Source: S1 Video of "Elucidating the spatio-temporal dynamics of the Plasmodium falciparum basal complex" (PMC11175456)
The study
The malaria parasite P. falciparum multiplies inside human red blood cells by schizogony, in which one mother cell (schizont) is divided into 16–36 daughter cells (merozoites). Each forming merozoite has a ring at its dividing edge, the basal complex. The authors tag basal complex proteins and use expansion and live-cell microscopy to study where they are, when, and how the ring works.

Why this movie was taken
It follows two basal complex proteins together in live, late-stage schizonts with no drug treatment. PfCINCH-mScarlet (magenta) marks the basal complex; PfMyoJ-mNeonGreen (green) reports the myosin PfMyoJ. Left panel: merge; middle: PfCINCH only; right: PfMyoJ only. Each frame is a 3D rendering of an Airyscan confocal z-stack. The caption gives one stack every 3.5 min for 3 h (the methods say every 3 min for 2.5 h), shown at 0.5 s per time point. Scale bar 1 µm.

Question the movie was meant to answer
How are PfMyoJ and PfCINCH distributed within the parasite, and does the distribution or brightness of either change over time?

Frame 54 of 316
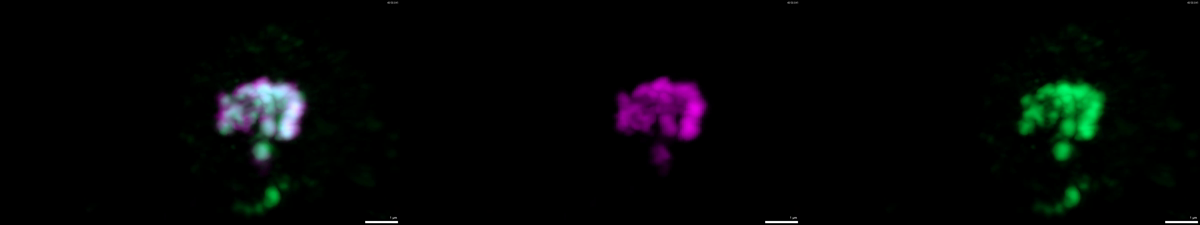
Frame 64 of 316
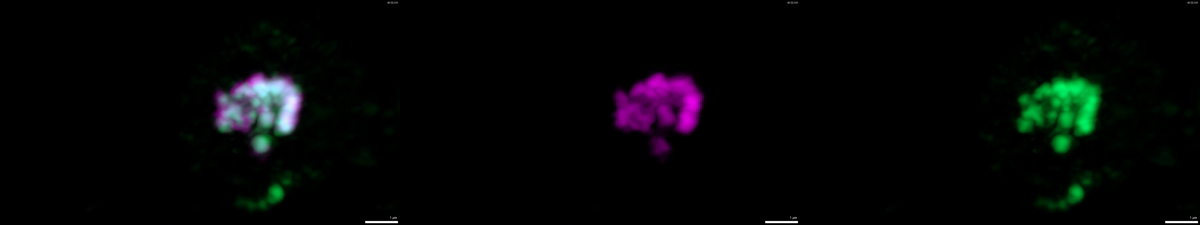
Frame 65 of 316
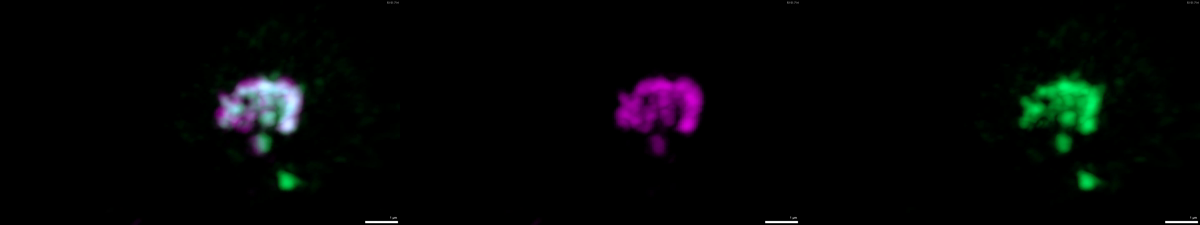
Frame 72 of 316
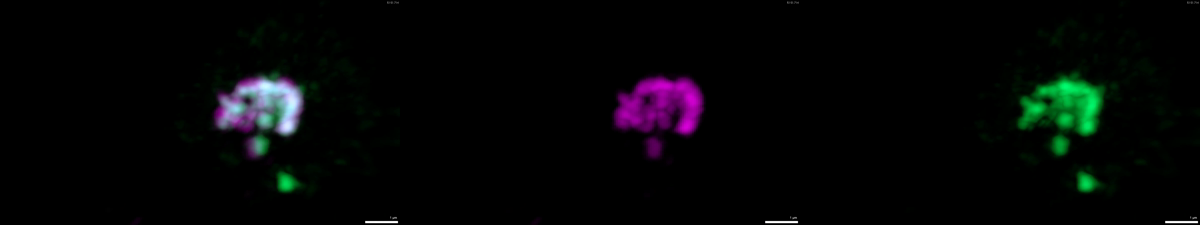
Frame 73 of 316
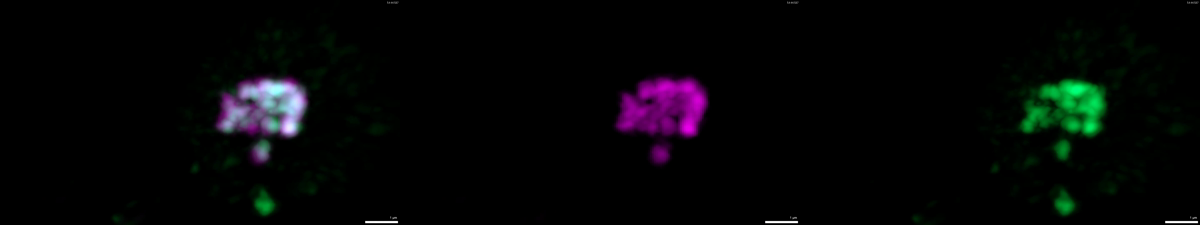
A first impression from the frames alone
PfMyoJ leaves the basal complexes while PfCINCH stays, and this loss comes before the rings scatter. Seen: both proteins coincide at first. PfMyoJ on the cluster then falls by about half by frame 129 and over 80% by frame 219, while PfCINCH drops only about 7% (my earlier sums). The foci begin to spread only from about frames 249-264. Inference: PfMyoJ may be a transient motor released as narrowing finishes, with PfCINCH a longer-lived scaffold, so basal complex disassembly would have an order. Faster bleaching of mNeonGreen or extinction of a fluorescent tag are rivals. The companion PfSLACR-mNeonGreen movie dims much less over a similar number of steps, which argues against bleaching alone.

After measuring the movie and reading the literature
Myosin leaves division rings before daughter cells scatter
In one dividing malaria parasite, a motor protein fades from the rings at the base of the daughter cells and gathers in separate clumps while another ring protein largely stays, and the source paper already reports and plots this from the same movie.

A late malaria schizont holds a cluster of daughter cells, each with a ring at its base. At the start of this movie both tagged proteins sit together on rings that are already narrow. Over the next time points the myosin PfMyoJ goes and PfCINCH largely stays.

I measured one schizont at 23 time points. All 12 separable foci start above half the initial median ratio; at the end 0 of 14 do, and 1 of 14 keeps a fifth. Green in the CINCH area falls to 51% by step 10, 20% by step 15 and 6% at the end; CINCH holds near its starting level to step 18, then drops by a quarter. The cluster widens only from steps 18-19. Loss first, scatter later, is real in this cell.

The loss is not uniform: variation between foci rises several fold and green-only clumps appear. One clump, tracked alone, keeps its brightness for 11 time points while the rings lose about 90% of their ratio; it is near display saturation and vanishes at the last step. In the SLACR movie diffuse green is level for 14 exposures while rings lose two thirds. This argues against bleaching alone. It does not remove it: total and diffuse green fall here too, and clumps do not recover all of the signal.

The first reader used SLACR as a control that does not dim. It does, and its ratio halves only 1-3 steps before scatter, so a long lead is not general. No other MyoJ movie opened reaches this stage.

The wider inference is partly supported. Removal after narrowing is sound. That clump protein came from the rings, that release is an ordered step, and that MyoJ acts as a motor in narrowing are untested here; the movie contains no narrowing, and the paper's MyoJ knockout contracts normally.

None of this is new. Figure 4 of the paper is built on this movie, plots merozoites of this same schizont, and concludes that MyoJ leaves between the end of contraction and egress, likely for the residual body. S3 Fig adds a second schizont; S2 Fig and Figure 3 show the same in fixed cells. Earlier work showed PfPPP8 leaving before CINCH.

One loose end remains. About 69% of fixed post-egress merozoites keep MyoJ, and a live series in S2 Fig C still shows it on many foci at 48 min, whereas few foci keep it here. Bleaching, E64 stalling, staging or thresholds could explain the gap; one rendered cell cannot decide.

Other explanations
1. mNeonGreen bleaching alone: about 3%. For: smooth decline, parallel fall of S1 haze, falling total green. Against: rings diverge; the tracked clump does not fade for 11 time points, though near saturation; S2 haze is level for 14 exposures at the same stated laser power; MyoJ rises over 26 time points in S3; S2 Fig C prints MyoJ-mNeonGreen still strong on many foci at 48 min (display scaling unknown); fixed cells show depletion.
2. Bleaching or dilution exaggerating real removal: about 60% as a contributor. For: at the end 1 of 14 foci here keeps over a fifth of the initial ratio, while about 69% of fixed post-egress merozoites stay MyoJ-positive and about 80% are dual positive in the MyoJ/SLACR line. Against: one schizont, E64-stalled comparison, different thresholds.
3. Degradation or tag quenching as main cause: about 5%. For: signal not fully recovered; the tracked clump itself vanishes at step 22. Against: clumps stay bright until then and another is still bright at the end.
4. Rendering, focus or drift: about 2%. Against: CINCH in the same rendering holds to step 18.
5. Release as a step that triggers scattering: cannot tell. The lead is about 8 steps in S1 (MyoJ) and 1-3 in S2 (SLACR), one schizont each.

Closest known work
PMC11175456 (source, opened): same observation, same schizont, same conclusion; it does not time loss against scattering, and that timing in one schizont is all that is left.
PMC10317984 (opened, passages): same lab; PfPPP8 leaves during contraction and is degraded before egress while CINCH persists, so ordered departure was already known. MyoJ appears as mid-segmentation recruited; in the passages read its removal is not described.
PMC6851706 (opened, passages): P. berghei MyoJ-GFP at the sporozoite/oocyst-body junction; not seen in schizonts.
PMC5477499 (opened, passages): Toxoplasma MyoJ stays at the basal pole of mature parasites and is needed for constriction; differs in persistence and function.

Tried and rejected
Bleaching alone, tested with haze, clumps, S2 and S3: rejected as sole cause, not as contributor.
S1 haze as a clean bleach standard: rejected, may contain ring blur and soluble MyoJ.
Isolated lower ring: lost at steps 14-20 and contaminated by a nearby clump; not used for numbers.
First clump measurement jumped between clumps; replaced by the nearest-peak track in a check.
SLACR as a non-dimming control: rejected, it is itself removed.
S3 and S4 as tests of removal: they end too early.

